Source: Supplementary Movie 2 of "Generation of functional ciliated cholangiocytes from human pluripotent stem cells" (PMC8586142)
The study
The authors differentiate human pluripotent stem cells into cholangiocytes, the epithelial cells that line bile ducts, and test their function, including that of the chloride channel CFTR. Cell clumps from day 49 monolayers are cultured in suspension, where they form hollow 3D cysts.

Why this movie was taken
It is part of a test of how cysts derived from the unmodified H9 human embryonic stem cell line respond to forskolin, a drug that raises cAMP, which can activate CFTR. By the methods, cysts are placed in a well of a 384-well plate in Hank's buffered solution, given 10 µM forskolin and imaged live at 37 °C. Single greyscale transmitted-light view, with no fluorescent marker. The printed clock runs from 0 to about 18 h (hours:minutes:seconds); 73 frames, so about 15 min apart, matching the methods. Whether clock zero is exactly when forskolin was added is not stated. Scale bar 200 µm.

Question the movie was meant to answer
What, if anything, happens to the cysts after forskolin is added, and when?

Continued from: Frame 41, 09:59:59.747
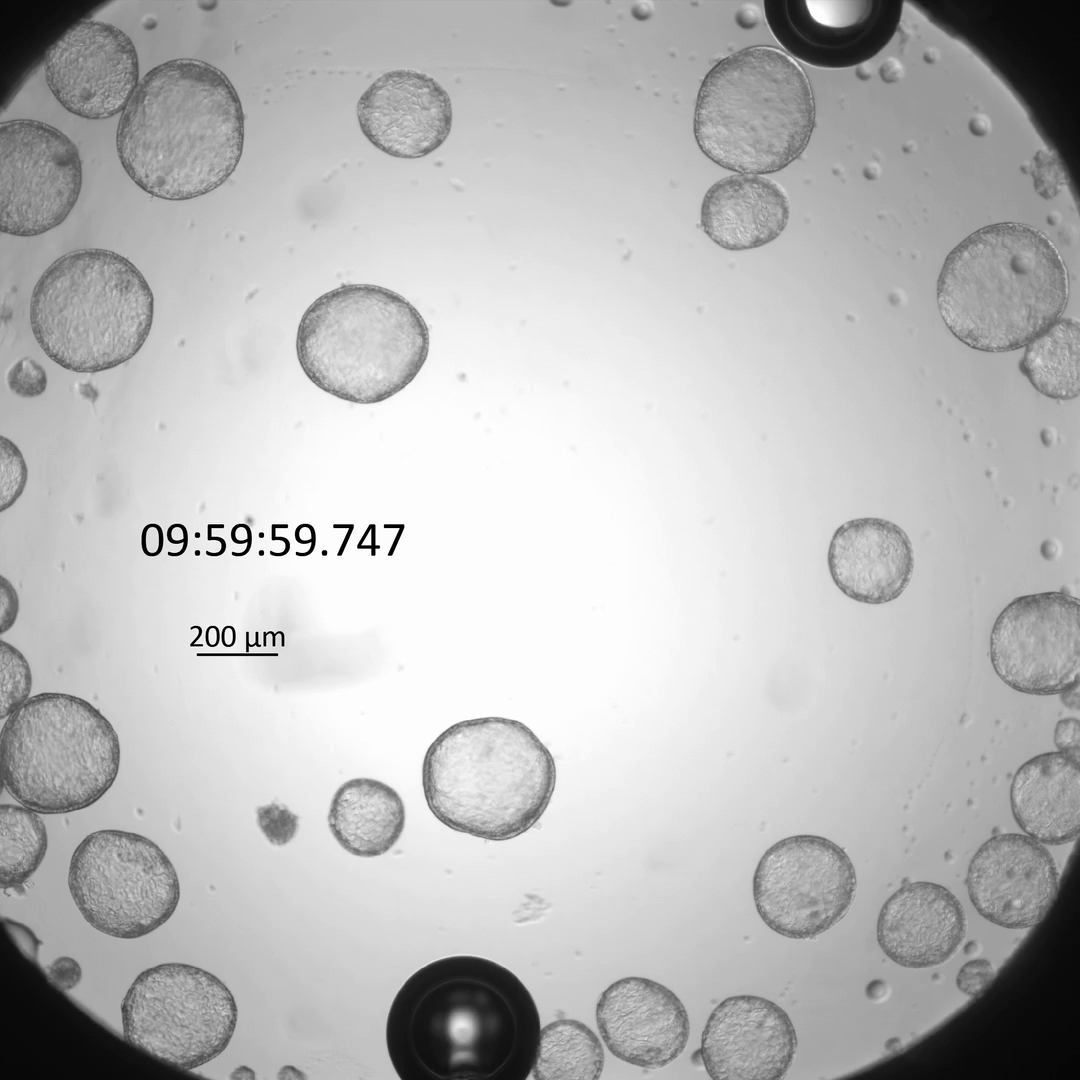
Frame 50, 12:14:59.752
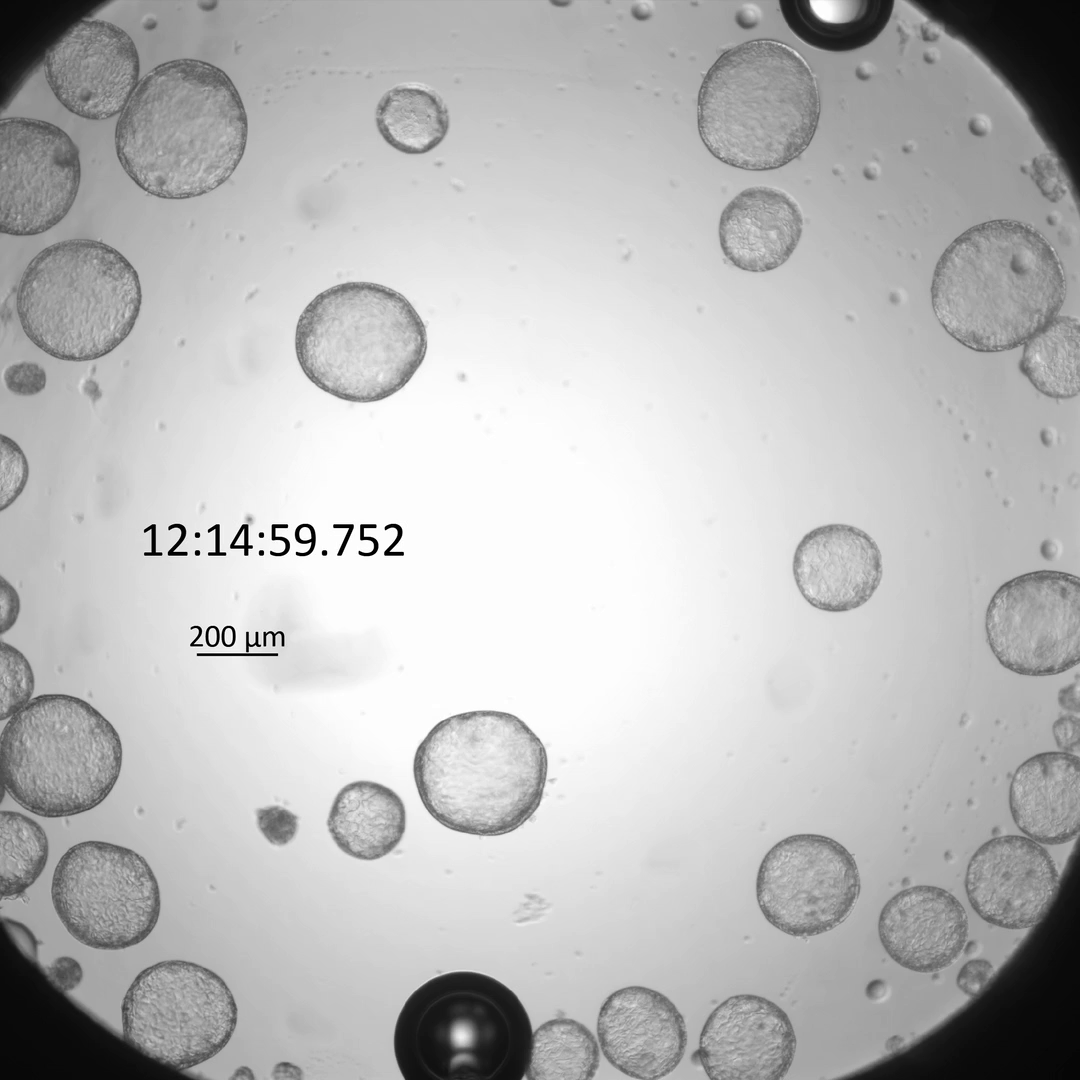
One cholangiocyte cyst has lost its trapped fluid: the cyst near the top, left of centre, begins to shrink at about 11:15, falls from roughly 229 to 209 µm by 12:00, about a quarter of its volume as a sphere, then drops within 15 minutes to roughly 175 µm, under half its peak volume. Neighbours hold their size, so a local leak that widens or ends in a small rupture is likelier than fading secretion or absorption. The cells draw into a thicker rim around a smaller lumen, probably by recoil of a wall held under tension. No breach is visible; perhaps a junction failed or a cell died.

Elsewhere inflow and loss nearly balance: most cysts change by 0 to 2% in diameter, though the isolated cyst on the right gains about 3%. The small thick-walled cyst has nearly stopped. Near the upper right, the smaller cyst separates from its partner by about 11:30, so the two had not fused, and then becomes nearly round.

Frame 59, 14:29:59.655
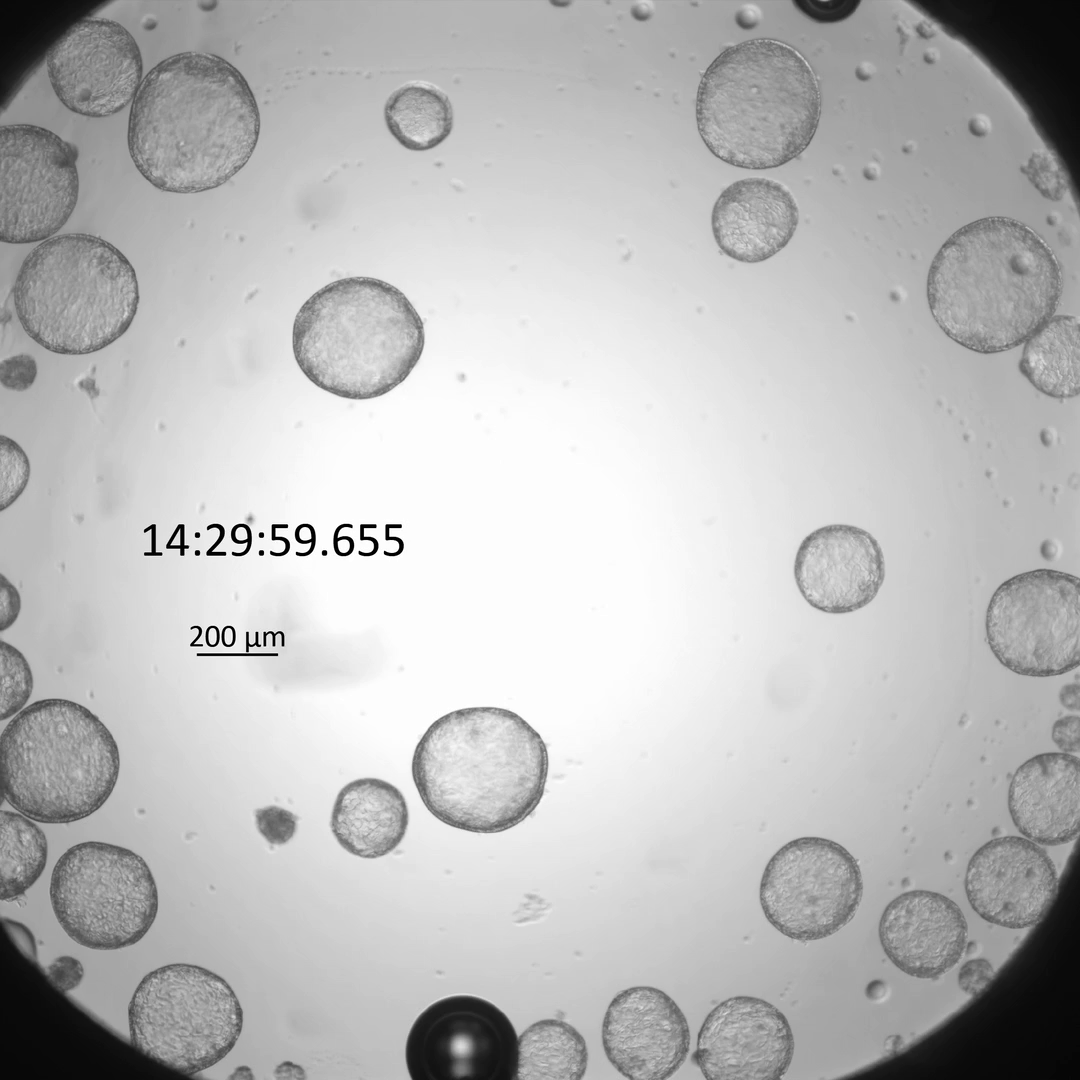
The cholangiocyte cysts have reached a near-plateau, with fluid entry and loss almost matched. Most change by 0 to 1% in diameter, within measuring error, and the small thick-walled cyst has stopped widening. A few on the right side of the well, including the smaller one near the upper right, may still gain 1 to 2%. No intact cyst deflates, so the sealed walls hold their fluid.

The cyst that lost its fluid does not refill. It instead draws in slightly further, from roughly 175 to 170 µm, nearly all within the first 15 minutes, then keeps its size with a round shape, a thick rim and a small lumen. With a resealed wall and secretion at its early pace, it should have widened by several percent. Either the leak persists, with the wall now fully relaxed, or its cells now secrete little. This does not settle why the intact cysts have plateaued, because a damaged cyst may not represent them.

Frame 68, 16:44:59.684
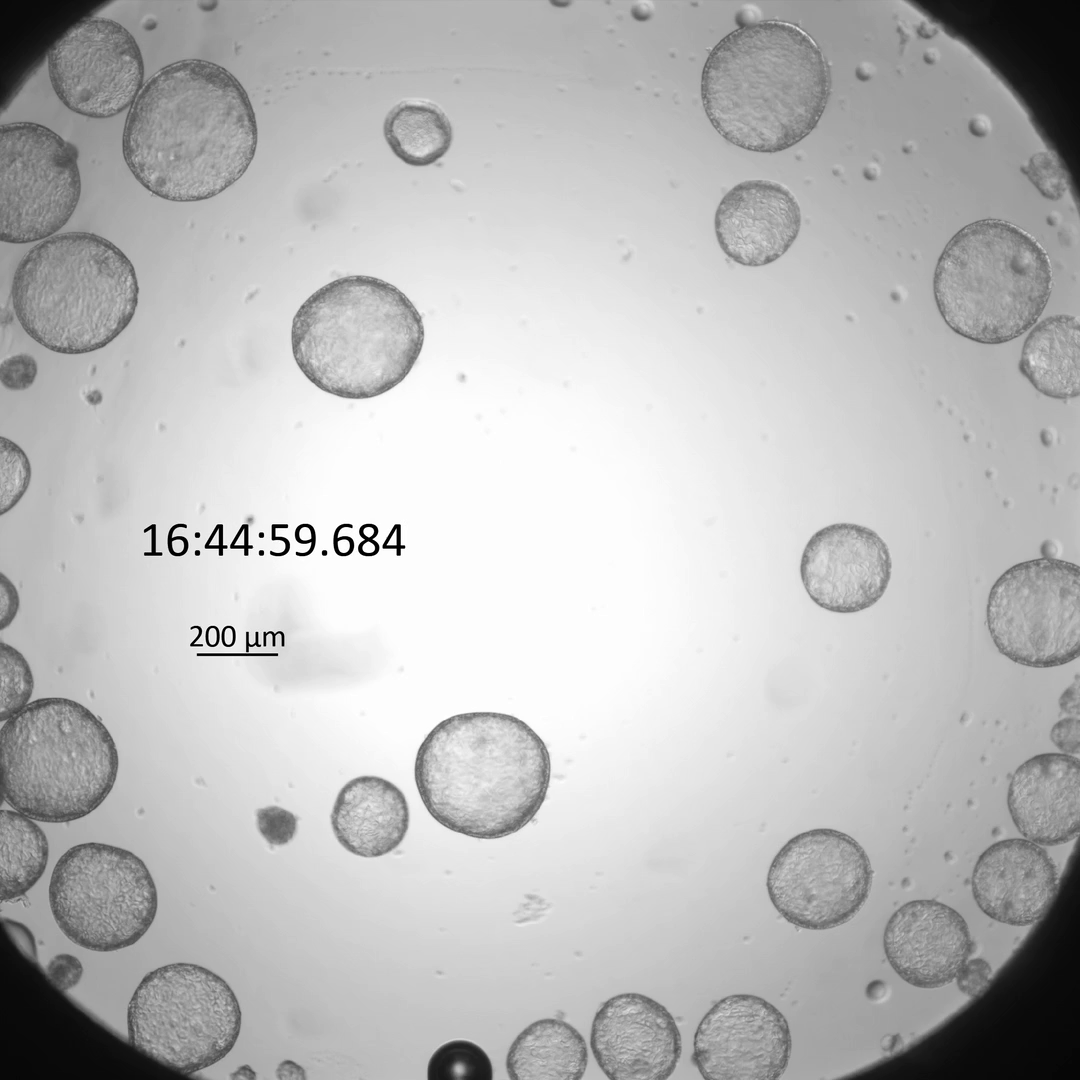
A second cholangiocyte cyst has abruptly lost fluid: the large one near the right edge, whose wall was creased early on, shrinks between 14:30 and 15:00 from roughly 335 to 300 µm, about 30% of its volume as a sphere. Its neighbours hold their size, so a brief local leak in a stretched wall is again likelier than absorption, although no breach is visible. Unlike the first leaker, it keeps most of its fluid and then holds nearly steady, regaining at most 1 to 2% in diameter, perhaps because the gap resealed or because recoil stopped once tension was relieved.

Neither leaker refills appreciably; the first stays near 165 µm. Lower pressure should favour refilling if the second cyst's wall has resealed, so this leans toward faded secretion, but a persistent leak remains possible.

The intact cysts stay at their plateau, with changes of about 0 to 2% in diameter. The isolated cyst on the right may still gain slightly, while the smaller one near the upper right has stopped.

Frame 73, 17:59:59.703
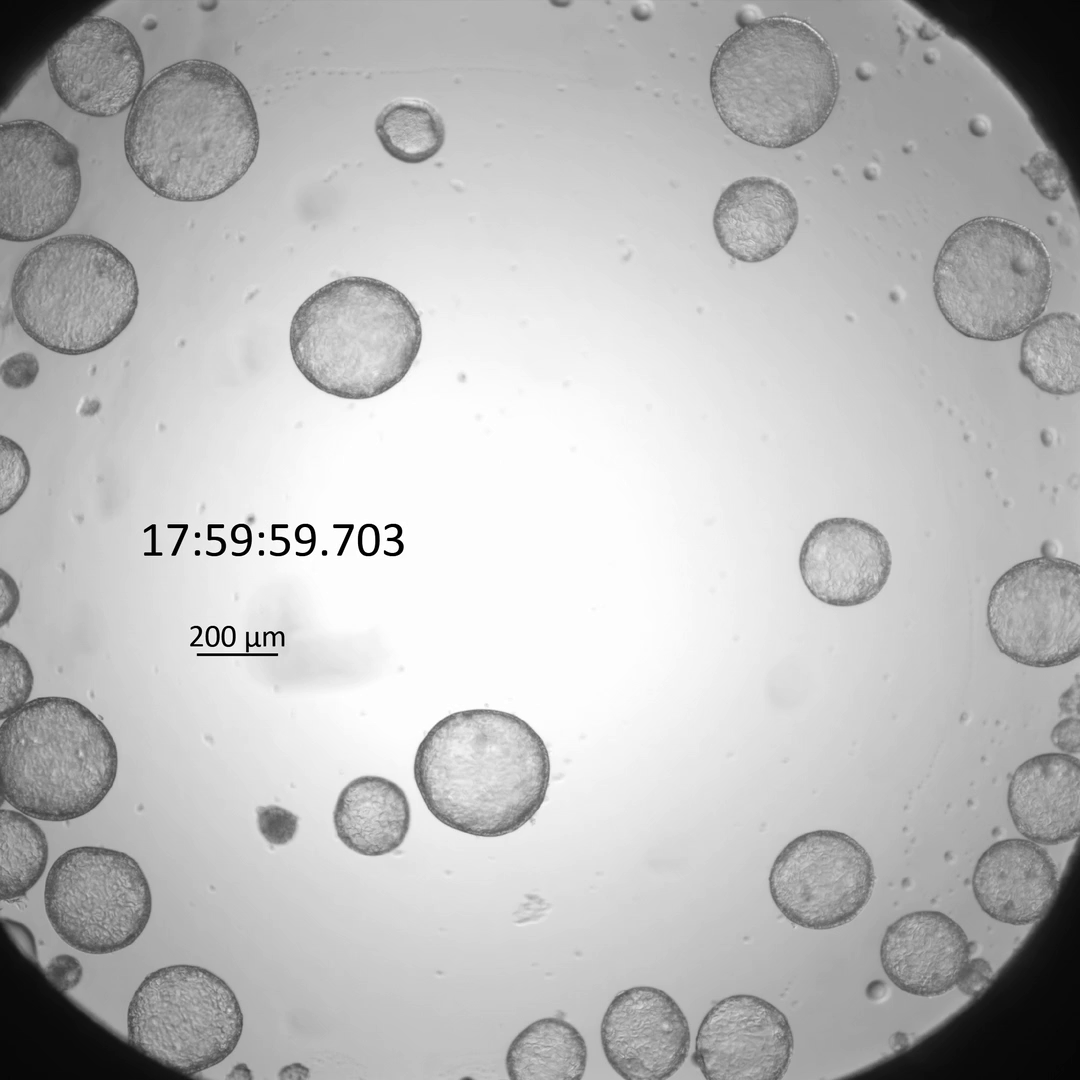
The cholangiocyte cysts end the movie at their plateau, with fluid entry and loss balanced: intact cysts, including the isolated one on the right and the small formerly thick-walled one, change by no more than about 1 to 2% in diameter, within measuring error. No further cyst leaks, so the remaining stretched walls stay sealed.

Neither leaker refills. The first stays near 165 µm with its thick rim. The second still spans about 290 to 305 µm three hours after its loss; with a sealed wall and early-pace secretion it should have widened visibly. Because it keeps most of its fluid without shrinking, faded secretion now looks somewhat likelier than an open breach, although a slow leak matched by inflow would look the same.

Overall, swelling begins within 45 minutes, continues for hours, then levels off between about 10 and 14 hours. That fits cAMP-driven secretion, but without untreated or CFTR-blocked cysts, this movie alone cannot assign it to forskolin or CFTR.

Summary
Each cyst is a closed cholangiocyte epithelium around a fluid-filled lumen. In bile ducts, cAMP can open apical CFTR; chloride and bicarbonate enter the lumen and water follows. With no outlet, net secretion should stretch the wall.

Most clear-lumened cysts widen by about 2 to 6% within 45 minutes and keep swelling steadily past 3 hours, while their rims thin and angular or creased walls smooth out. Swelling slows between 05:30 and 07:45 and levels off between about 10 and 14 hours, as fluid entry and loss come into balance. Intact cysts I could measure end about 16 to 35% wider than at clock zero, or 1.6 to 2.5 times the volume as spheres. Two cysts lose fluid: one starts to shrink at about 11:15 and gives way between 12:00 and 12:15, the other drops between 14:30 and 15:00; neither refills appreciably. A small lumenless clump darkens and becomes ragged without swelling, so a change in magnification cannot explain the growth.

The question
The cysts swell: growth averages about 2% in diameter in the first 15 minutes and 4% by 44:59 (minutes:seconds), is clear by 03:14:59, slower by 07:44:59, and near a plateau at 14:29:59 that holds to 17:59:59. No lag or later burst marks an onset; the first 15 minutes may be somewhat faster, but the field also shifts then. The movie answers what happens and when clearly, measured from clock zero.

It answers only partly whether forskolin is responsible. There is no pre-drug period, the moment of addition is unstated, and no vehicle-treated, CFTR-inhibited or CFTR-deficient cysts appear. Hours of swelling fit cAMP-driven secretion better than a brief osmotic adjustment, but basal secretion could contribute, and CFTR is not tested.

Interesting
1. The first leaker deflates slowly for about 45 minutes, then recoils to roughly 175 µm, about its clock-zero diameter, and slightly below it, regaining a thick rim. Its wall may therefore store largely reversible stretch, though active contraction could contribute (moderate confidence). Puncture cysts by laser at different times, with and without a myosin inhibitor.

2. Neither leaker refills appreciably: the second still spans about 300 to 305 µm, some 20% above its starting size. Secretion may have faded, or slow leaks may persist (low confidence between these). Adding fresh forskolin and buffer, with a fluorescent dextran outside the cysts, would test both; dextran entry would reveal a breach.

3. The small thick-walled cyst starts swelling with the others but slows later than most, still gaining about 7% between 05:30 and 07:45, and ends about 35% wider, among the largest gains. A thick wall may give cells more room to flatten before tension limits the lumen, so wall thickness could affect swelling assays (low confidence, one cyst). Relate initial wall thickness to swelling in many cysts, using a membrane label to measure cell height.

